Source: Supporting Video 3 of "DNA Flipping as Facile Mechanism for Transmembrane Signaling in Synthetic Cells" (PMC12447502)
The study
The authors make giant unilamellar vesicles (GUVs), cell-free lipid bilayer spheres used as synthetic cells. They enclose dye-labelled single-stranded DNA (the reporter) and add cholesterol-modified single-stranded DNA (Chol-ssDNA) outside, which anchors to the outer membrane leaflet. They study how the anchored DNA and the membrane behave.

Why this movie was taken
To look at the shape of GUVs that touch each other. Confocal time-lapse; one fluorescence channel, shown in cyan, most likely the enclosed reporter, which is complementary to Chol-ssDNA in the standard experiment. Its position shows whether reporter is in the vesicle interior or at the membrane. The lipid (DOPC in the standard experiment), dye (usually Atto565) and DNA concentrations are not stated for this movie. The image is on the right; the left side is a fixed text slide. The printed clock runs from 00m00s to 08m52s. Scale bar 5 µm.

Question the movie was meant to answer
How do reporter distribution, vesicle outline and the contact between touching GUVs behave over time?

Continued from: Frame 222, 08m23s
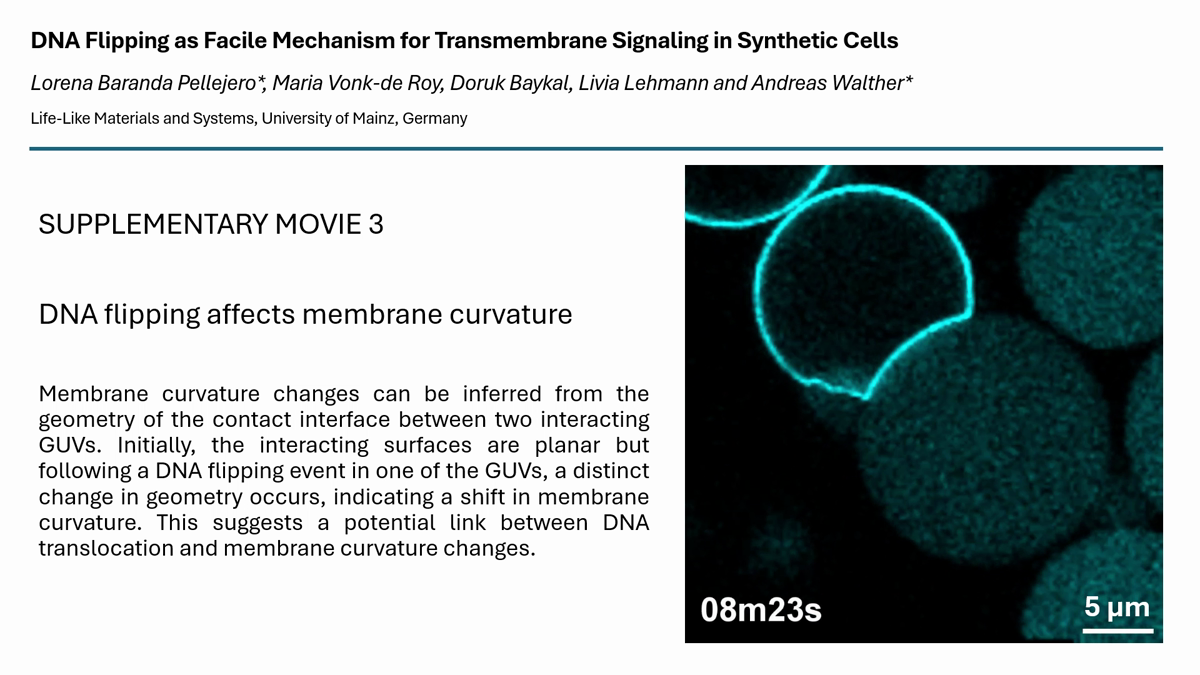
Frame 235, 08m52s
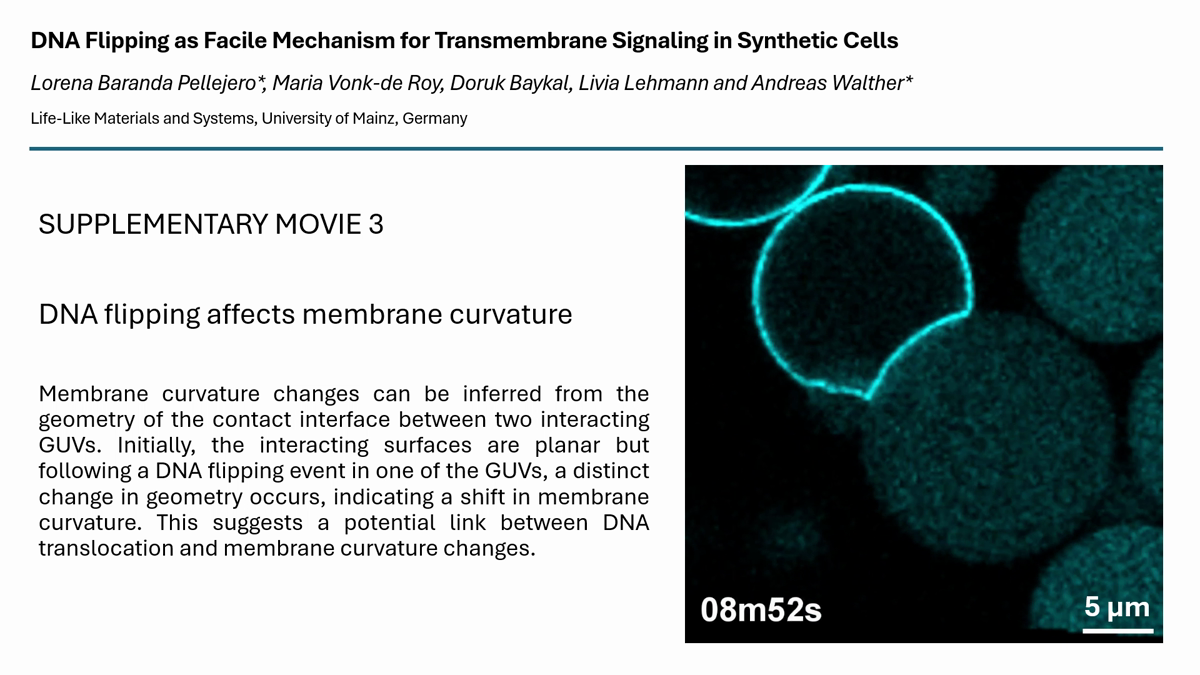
The pair's shape does not visibly change in these last 29 s, so the bulge is lasting on this timescale: the larger GUV has held its place in the switched one for about two and a half minutes, the last minute with no measurable deepening or relaxation. The switched GUV keeps most of its reporter on the membrane, as expected for stable hybridisation, although the faint, even lumen signal remains and does not clear. The larger GUV stays filled and rimless about six and a half minutes after its partner's rim appeared, so an adhering, switched membrane does not by itself pass on flipping within this time. The wall beside the old dent shows only small changes in its unevenness, and haze from the out-of-focus body remains there.

Across the movie, reporter capture came first and the main contact snapped into a curve about four minutes later, then deepened over about a minute. That order fits a switched GUV whose softening crossed a threshold, perhaps through leakage, leaflet imbalance or a brief pore, but tension and volume were not measured, and the moving small body remains an alternative trigger.

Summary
Each GUV is a lipid bilayer enclosing dye-labelled reporter DNA. Chol-ssDNA anchors outside, so reporter should collect at the membrane only if the anchored strand reaches the inner leaflet, or DNA crosses a defect. At 00m00s two touching GUVs hold free reporter, their contact nearly flat, while a neighbour already has a rim. From about 02m20s to 02m26s the smaller GUV gains a rim, first along the contact and the adjoining free wall on one side, and all round by about 02m47s. Its lumen is mostly cleared by 03m49s and its capture nearly complete by 04m57s. The larger GUV never switches, and the sharp boundary argues against free mixing of their contents. A small body dents the switched membrane from about 03m08s, then blurs by 06m06s. The main contact stays almost straight to 06m22s, snaps into a curve by 06m25s as the larger GUV bulges into the switched one, deepens until about 07m30s, and holds that shape to 08m52s. A faint signal returns to the switched lumen from about 07m00s. The switched GUV has probably softened, though tension and volume were not measured.

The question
The movie answers partly. Reporter relocation is clear: the smaller GUV's lumen is filled at 02m09s, and its reporter lies mainly at the membrane by 03m49s, whereas the larger one stays filled to 08m52s, only dimming as the other unswitched GUV does. The shape change is also clear: the contact is nearly flat at 00m00s and 02m09s, straight at 03m49s, and curved into the switched GUV at 07m15s and 08m52s, with a final radius of about 9 µm, close to the larger GUV's own, while most of the free outline stays round. The cause is not clear. The bend follows the first rim by about four minutes and happens within about 3 s, in one pair and one optical section, with a moving small body nearby. The slide's proposed link between translocation and curvature is therefore supported by sequence, not proven.

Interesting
1. The smaller GUV's rim builds first on one side, including the contact and the free wall beyond one end of it, and last on the wall facing away from its partner. A local start followed by sideways spread fits this, and in the same study's first movie a rim also begins on one arc and spreads round. Whether the contact itself promotes flipping is open: it looks first partly because a rim shows easily between two filled lumens, and in that first movie the rim starts away from the large neighbouring vesicle. My confidence in a one-sided start is moderate, and in a role for the contact low. Fast volumetric imaging of many paired and isolated GUVs would show whether contacts favour initiation.

2. Neighbouring GUVs switch separately and at different speeds: the rimmed neighbour still holds visible free reporter at 02m09s, while the smaller GUV clears most of its own within about 90 s. The difference in timing is certain. A rare defect opening in each membrane could explain it, but so could different lipid or Chol-ssDNA content; my confidence is moderate. Measuring switching times alongside an impermeant external dye and labelled Chol-ssDNA would help separate these.

3. The contact snaps only after capture is essentially finished, then relaxes over about a minute and holds. Before the snap, its very slight bow toward the larger GUV fades over about three minutes, a change of only about 0.1 µm that could also come from a focus shift. Slow softening that crosses a threshold would fit, as would a brief pore, a slipping contact edge or the small body letting go; my confidence in softening is low to moderate. Three-dimensional volumes, a tension-sensitive dye or micropipette aspiration, with non-complementary reporter as a control, could test this.

